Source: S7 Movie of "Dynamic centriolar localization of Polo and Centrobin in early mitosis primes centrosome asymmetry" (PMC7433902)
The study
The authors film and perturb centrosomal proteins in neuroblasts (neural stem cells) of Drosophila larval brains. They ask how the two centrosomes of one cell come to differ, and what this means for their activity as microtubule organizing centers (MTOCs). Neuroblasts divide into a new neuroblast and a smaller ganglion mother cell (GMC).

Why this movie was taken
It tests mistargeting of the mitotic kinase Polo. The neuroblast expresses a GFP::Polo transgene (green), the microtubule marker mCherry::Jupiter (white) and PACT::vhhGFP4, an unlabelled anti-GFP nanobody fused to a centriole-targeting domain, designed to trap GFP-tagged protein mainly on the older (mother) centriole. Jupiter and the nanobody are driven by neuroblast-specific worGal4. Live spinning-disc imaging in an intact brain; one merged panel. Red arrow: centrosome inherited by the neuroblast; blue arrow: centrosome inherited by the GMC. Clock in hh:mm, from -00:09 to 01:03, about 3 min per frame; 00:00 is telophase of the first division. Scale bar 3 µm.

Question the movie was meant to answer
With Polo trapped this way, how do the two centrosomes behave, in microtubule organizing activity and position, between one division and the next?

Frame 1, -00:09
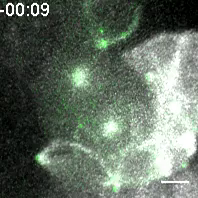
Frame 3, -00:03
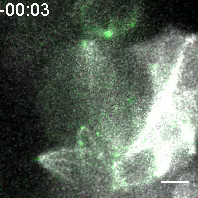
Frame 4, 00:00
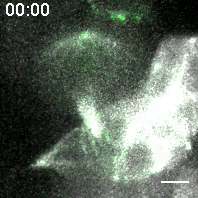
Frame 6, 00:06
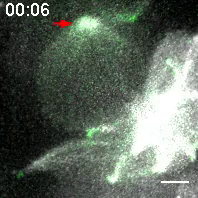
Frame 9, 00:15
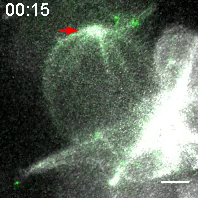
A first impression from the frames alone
The Polo spot at the neuroblast–GMC interface may predate the first division, so it may be an older remnant rather than this division's midbody. The notes treat the persistent basal Polo spot as the midbody of the 00:00 division. Seen in frames: a Polo spot is already near this site at -00:06, and a small Polo-dotted loop is there at -00:03, before the telophase bundle forms. Polo structures stay within about 2–3 µm of the site at most later times, and two separate spots are visible there at 00:27. At 01:03 a Polo-lined structure again lies about 2 µm from the new central spindle. Established: larval neuroblast midbodies can stay at the new interface, and the last-born GMC interface helps set the next axis (PMC6138640, cited in the notes). Inference: remnants of more than one division may collect at one basal site, and successive cleavages may land beside them. Alternatives are kinetochore Polo at -00:06, a neighbour's membrane, or several unrelated spots crossing the plane.

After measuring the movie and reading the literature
Basal Polo spot is probably two structures
In one filmed fly neural stem cell, spots of the kinase Polo were already present at the cell's base before it divided, so the spots seen there later cannot all be assumed to be that division's leftover midbody, but whether they are leftovers of earlier divisions was not shown.

When a larval neuroblast divides, its midbody is left at the interface with the new ganglion mother cell (GMC). The first reader asked whether the lasting basal Polo spot really comes from the filmed division. The tests that would decide this, a midbody marker and 3D tracking, cannot be run here, and 2D tracking fails at 00:18-00:30. What follows concerns one cell.

Polo was there before the division: in 3 of 3 frames before telophase, strongly in 2. At -00:06 a spot exceeds all 300 random positions, and at -00:03 a small loop is seen in both channels. At 2.86 µm off the spindle axis it is not a kinetochore. It carries Jupiter, driven in the neuroblast lineage, which favours a progeny cell.

At 00:03 two Polo spots are present: a weak one on the central spindle and a brighter one 1.5 µm off its axis. In 7 of 7 frames of S5 and S6, the brightest spot within 2 µm of the rod middle is within 0.63 µm of the axis. But this is a single frame, and at 00:06 the spot looks like an ordinary midbody. My reading is that a GMC edge with a Polo dot and the new midbody meet here. Two spots at 00:27 fit this; the drift of one spot into the other's place speaks against it.

Later a dot caps a thin line, and at 01:03 lies 2.07 µm from the new rod. Proximity does not carry the reader's case: at 3 µm chance does as well (p=0.12). Four of nine early spots recur within 1.5 µm, all at this site, but early spots in S5 also recur above chance (p=0.006).

S6 has basal Polo arcs before division; S5, without nanobody, has no comparable structure at the site. Neither shows one persisting beside the next cleavage. Basal spots are more frequent with nanobody (1.68 and 3.73 per frame, against 0.81), one movie each, so Polo held on GMC centrosomes by inherited nanobody is a serious rival. S4 centrioles support it only partly.

S4K Fig shows spots of this cell unlabelled; Fig 6, Fig 7 and S5 Fig do not address them. PMC6138640 already reports that midbodies stay at the interface, pass to the GMC or enter the neuroblast, and that internalization does not alter the axis.

Verdict: something older is present, so the spot should not be read as a single midbody. That it is an older remnant is untested. Low interest.

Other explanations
1. All spots from frame 5 on are the 00:00 midbody; the earlier structure is unrelated (about 25%). For: frame 6 matches midbody Polo in S5 and S6; smooth drift in frames 9-13; midbodies are known to stay at the interface (PMC6138640). Against: the separate off-rod spot in frame 5; return of a dotted line resembling frame 3.
2. Dot = GMC centrosome with Polo held by inherited nanobody (about 30%; may be true together with the best explanation). For: basal spots per frame (contrast above 38) 1.68 in S7 and 3.73 in S6 with nanobody, 0.81 in S5 without; S4 shows many centrioles in the progeny, some at ends of thick bundles. Against: one movie per genotype, unequal number of progeny in view; thin lines in S4 mostly lack a centriole at the tip; Jupiter percentile at Asl spots only 0.73.
3. Unrelated spots crossing the plane (about 20%): 2-3 µm proximity is within chance, and S5 spots also recur.
4. Non-lineage neighbour, e.g. glia (about 10%): Polo is expressed from its own enhancer, but the structure carries lineage-driven Jupiter. Overlap of cells not excluded.
5. Kinetochores (under 5%): 2.86 µm off axis and basal of the equator; the loop is in both channels.
6. Noise or compression (under 5%): above all random sites; codec blocks blur fine shape only.

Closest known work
PMC6138640 (opened), nearest: Pavarotti::GFP in larval neuroblasts. The midbody stays at the new NB/GMC interface and the previous one passes to the GMC (34 of 51 cycles) or is internalized by the neuroblast (17 of 51), with no effect on division orientation; membrane tubules also mark the interface. Same: successive remnants near one basal interface. Differs: midbody and membrane markers, no Polo, no nanobody. Left as new: only that Polo-dotted structures can be present there before a division and again later, in one nanobody-expressing cell.
PMC9603694 (opened at passages): review; remnants as polarity cues, including in newborn Drosophila neurons. Context.
PMC7433902 (source, opened): the passages read treat Polo at centrosomes.
PMC4312039 (abstract only): abscission in fly germline stem cells; different tissue.
Searches on Polo in neuroblast midbodies gave nothing closer.

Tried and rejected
2-3 µm proximity: not beyond chance. Recurrence of early spots: above random in S7 (p=0.003) but equally in S5 (p=0.006), so not specific. First rod test used unequal windows; repeated with one radius, the frame 5 result stands but is 1 frame, and S6 frame 5 also has an off-rod spot. Following two tracks through frames 10-14: failed. Nanobody effect on spot number: right direction, one movie each. Centriole-to-bundle link in S4: weak. Kinetochores: rejected by position.

